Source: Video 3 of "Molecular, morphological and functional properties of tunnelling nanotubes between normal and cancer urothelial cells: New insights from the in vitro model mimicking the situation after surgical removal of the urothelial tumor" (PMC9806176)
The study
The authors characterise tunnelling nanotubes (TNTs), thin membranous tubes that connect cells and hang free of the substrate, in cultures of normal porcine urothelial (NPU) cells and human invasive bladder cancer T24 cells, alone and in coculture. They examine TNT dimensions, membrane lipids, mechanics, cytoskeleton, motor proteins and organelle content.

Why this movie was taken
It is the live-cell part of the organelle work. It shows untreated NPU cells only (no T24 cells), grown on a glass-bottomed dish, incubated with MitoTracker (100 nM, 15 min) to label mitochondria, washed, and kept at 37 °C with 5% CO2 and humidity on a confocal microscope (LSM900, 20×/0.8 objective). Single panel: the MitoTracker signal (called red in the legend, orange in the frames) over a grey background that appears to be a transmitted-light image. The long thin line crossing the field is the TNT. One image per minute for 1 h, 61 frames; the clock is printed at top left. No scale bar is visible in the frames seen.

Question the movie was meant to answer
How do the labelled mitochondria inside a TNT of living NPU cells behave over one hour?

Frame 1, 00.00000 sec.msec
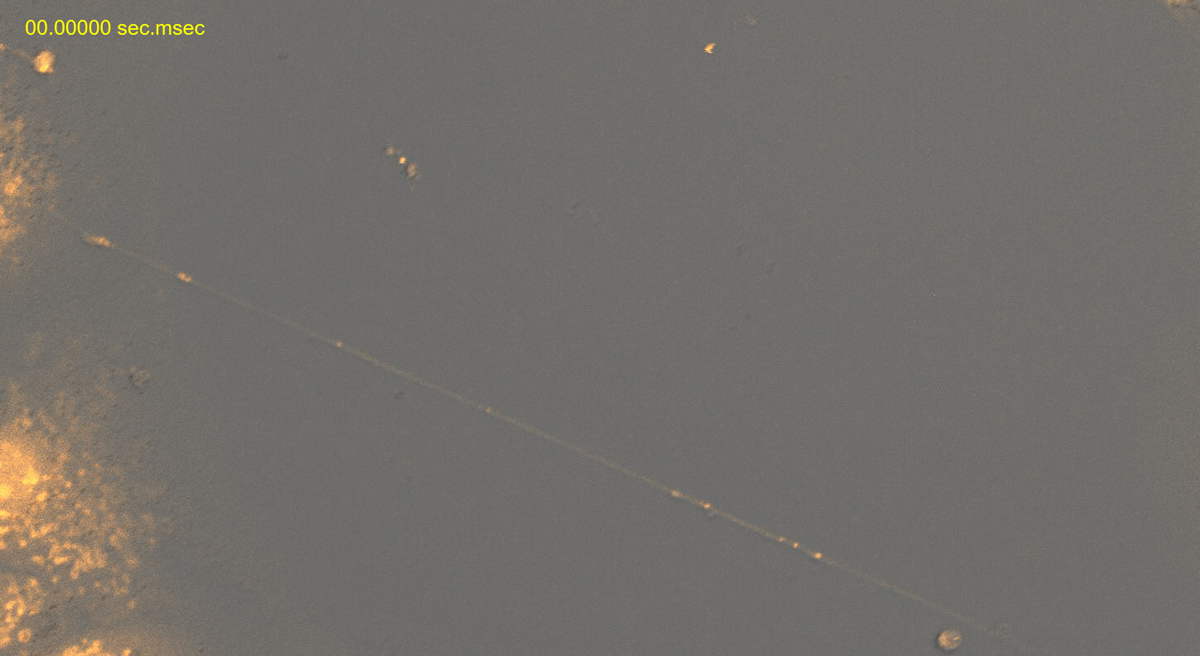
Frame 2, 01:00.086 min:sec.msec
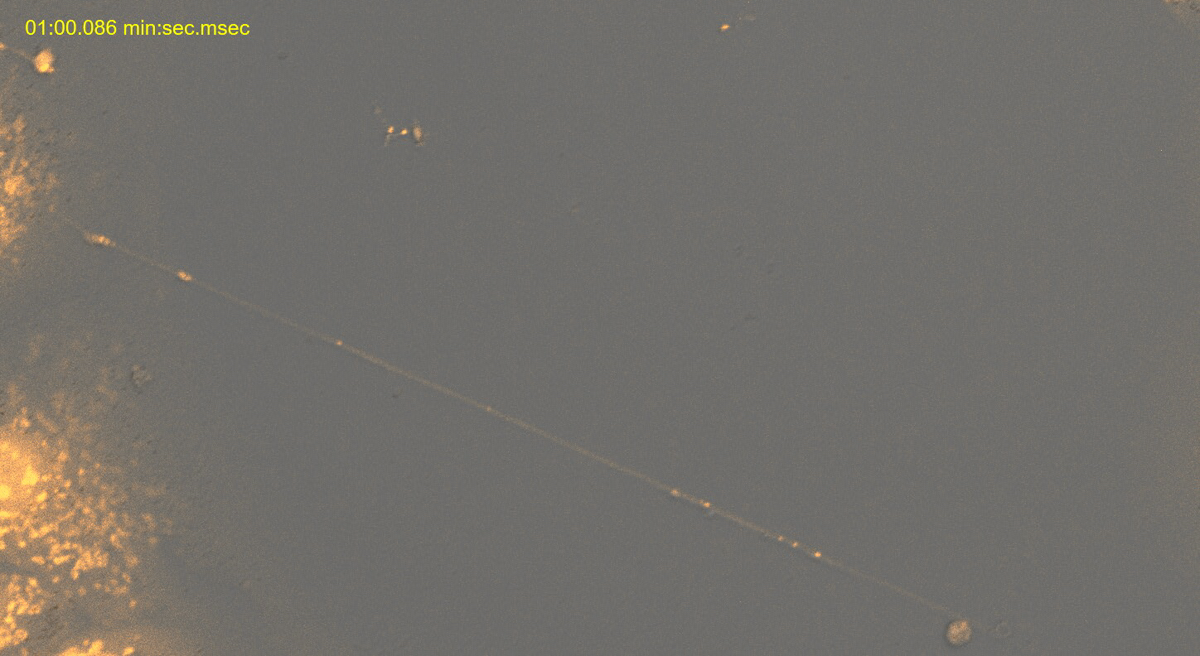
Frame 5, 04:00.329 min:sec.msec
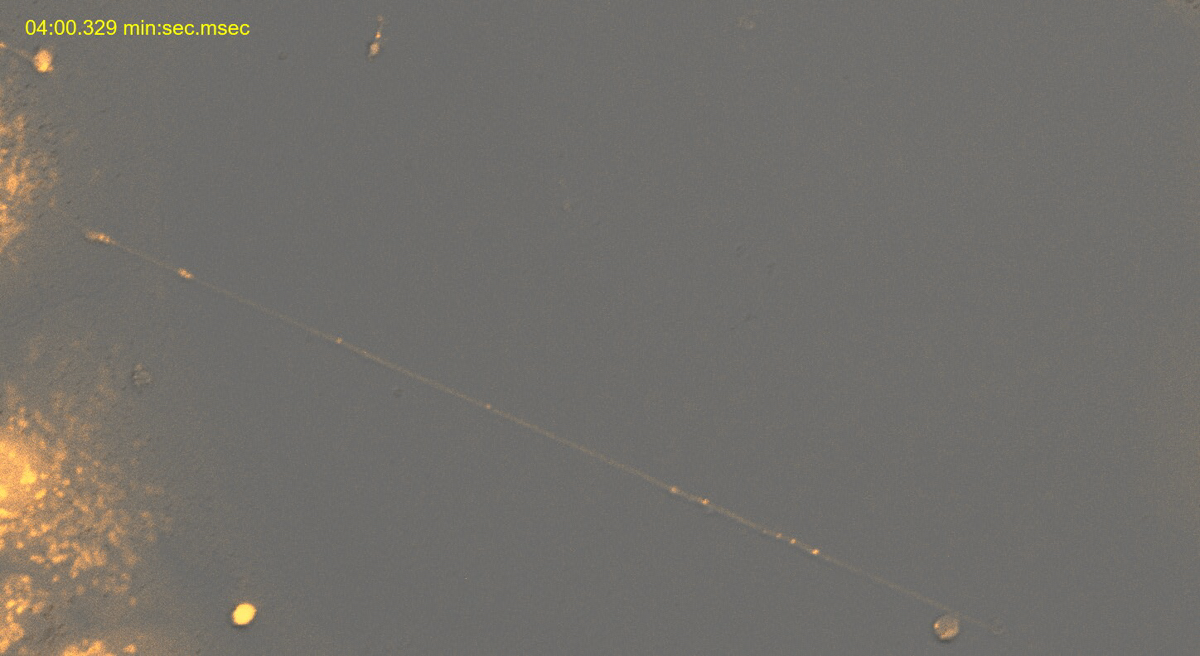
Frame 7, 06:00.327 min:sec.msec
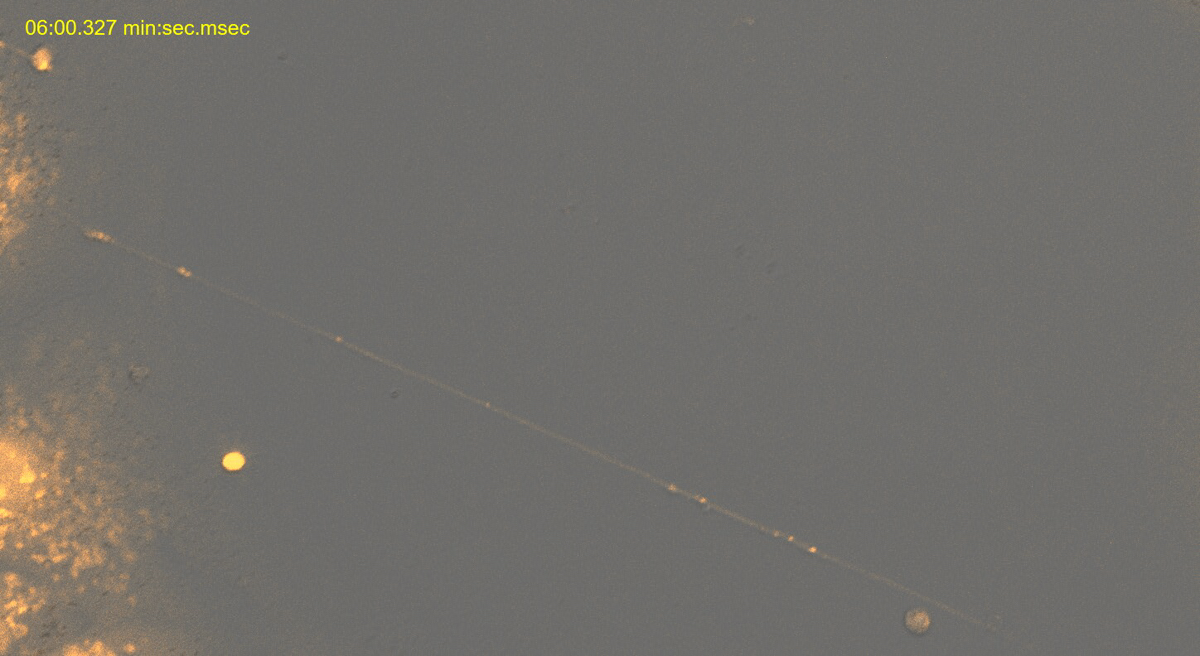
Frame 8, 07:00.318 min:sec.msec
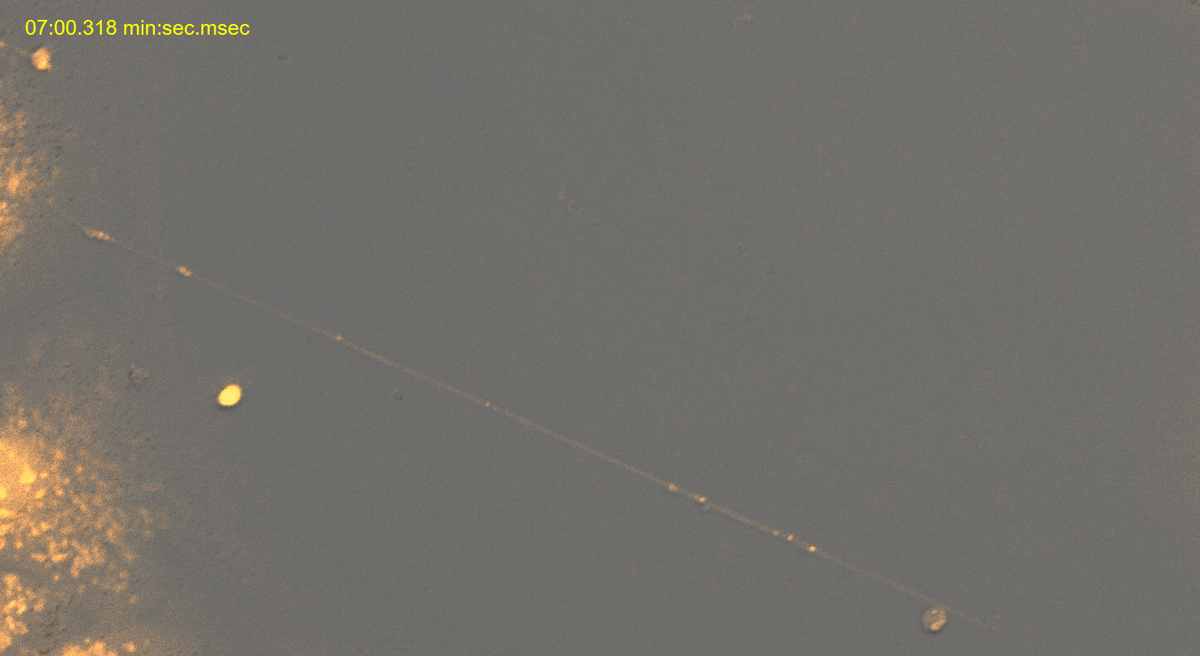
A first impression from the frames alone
One short stretch of the tube loses about half its length between two mitochondria while neighbouring intervals change little. Seen: their gap falls progressively to about half or less over the hour, with the two still resolved, while other distal gaps shrink by only around a tenth and the cell-side gaps hardly at all. The approach is one-directional and shows no run-and-pause pattern at one-minute sampling. Established: simple tilt or uniform shortening should scale all gaps of a straight tube alike. Inference: outer contents on a shared track may slip toward an anchored mitochondrion, a local contractile zone may be present, or a mitochondrion may act as a plug against which withdrawn material piles up. The pair could be approaching contact or fusion, which is not shown.

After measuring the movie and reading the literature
One short stretch of a thin tube halves
In the one tube filmed, four of nine mitochondria drew back toward the cell almost together over an hour, and the single gap between them and the next mitochondrion halved while the seven other gaps changed by a tenth or less.

What cannot be tested comes first. There is one tube, no label for membrane or cytoskeleton, and neither of the paper's other two movies shows labelled mitochondria. The cause is therefore open.

What is seen is clear. The tube, from normal pig urothelial cells, carries nine bright mitochondrial spots. The four nearest the cell keep their spacing for an hour to within 1%. The outer five drift toward the cell. One of the eight gaps, between the two innermost of those five, shrinks from 33 to about 15 pixels, while the others change by a tenth or less. Shortening at the rate of the neighbouring gaps would have removed about 2 pixels; 16 to 17 were lost, against jitter below half a pixel. The first reader's observation is correct. The closing is steady over many minutes, but the spots behind it slow down and speed up together.

My preferred reading is that the outer part of the tube moves inward as a unit and carries its mitochondria. The four outermost spots share their changes of speed, and a round structure about 200 pixels further out comes inward with them. Both gaps beside the collapsing one also shortened, which rules out the inner slide of one mitochondrion alone and makes an outward slide of the other unlikely. The excess could be contraction, telescoping, or sliding of an outer core past an inner one.

Several results go against a simple version. The stretch beyond the last mitochondrion shortened only 2-3%. The long gap on the cell side shortened without following the outer movement. The fitted edge of the bright tube moved irregularly, and a faint strand continues beyond it, so a free retreating tip is not established. Signal at the inner mitochondrion of the pair rose slightly relative to others, though the pair as a whole gained none.

The source paper reports the approach: its text says the mitochondria came closer, and Fig. 9 marks this pair with red arrows. It reads this as transport. The speed, roughly 0.13 micrometres per minute by my scale estimate, is about a tenth of the median in another cell type's nanotubes. The nearest known behaviour is in axons, where blocking microtubule assembly makes outer docked mitochondria withdraw in bulk while inner ones stay still. What is left as new is the measurement that shortening is concentrated in one of eight gaps of one tube. Bleached membrane marks and a microtubule label across the pair would decide between the readings.

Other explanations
1. Motor transport of separate mitochondria, the paper's reading (about 15%). For: inward direction; motors present in these tubes; M4-5 not tied to M9's speed. Against: shared slow-downs of M6-M9, the end structure comes along, and about 0.13 um/min is roughly a tenth of the 1.4 um/min median in another cell type's nanotubes. Motors hauling a whole bundle are not excluded.

2. The outer core slides as a rod inside a membrane that does not shorten there (about 25%). Not excluded; the end structure argues mildly against.

3. A plug at M5 with pile-up (about 10%). Against: M5-M6 summed signal relative to M7-9 falls from 0.94 to 0.78 and M6 stays 0.36. For: M5 relative to M7-9 goes from 0.30 to 0.36 at frame 51 and 0.32 at frame 61, though its window meets M6's as the gap closes (ratios). MitoTracker reports membrane poorly.

4. Tilt or kink (below 5%): halving needs about 60 degrees in this segment alone; off-axis bends are 1-2 px. No z-stack exists to test it directly.

5. Drift, bleaching or identity error (below 2%): the tube moves 37-49 px sideways. Two debris marks move up to about 4 and 10 px, with match scores of 0.76-0.81 and 0.51-0.72. Gaps do not depend on this.

6. Fusion of M5 and M6: still two peaks at frame 61; not shown.

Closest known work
PMC5544698 (opened), nearest: in chick sensory axons, blocking microtubule assembly makes docked mitochondria in the distal 75 um move back in bulk while those beyond 100 um stay still. Same: outer withdraw together, inner still. Different: neuron, drug-induced, described as a mirror image of the growth profile; no single collapsing gap in the passages read.

PMC9806176 (opened; source): same pair and approach, read as traffic. Left as new: the gap-by-gap measurement and the concentration of shortening in 1 of 8 gaps.

PMC3823856 (opened): docked mitochondria as marks of bulk cytoskeletal movement, during axon elongation.

PMC11035862 (opened): live nanotubes with linear, stepwise and two-way mitochondrial movement, median 1.4 um/min, lower extreme 0.8.

PMC13578904 (opened): myosin-II-independent actin contraction in membrane tubes pulled from axons.

PMC6244236 (opened), PMC5362504 (no match), PMC4532915 (no match) and PMC10999686 (tissue-scale axon bundles) do not bear closely on it.

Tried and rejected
A first kymograph on a wrong line was discarded and redone. Rejected: equal shortening of all gaps; inward slip of M6 alone (gap signs); kinking. Disfavoured but not excluded: slip of M5 alone, pile-up. A free tip was considered and not accepted because a faint strand continues. No lag between M6 and M9 at one-minute sampling. The edge fit was too irregular to confirm the hand-placed end structure minute by minute.

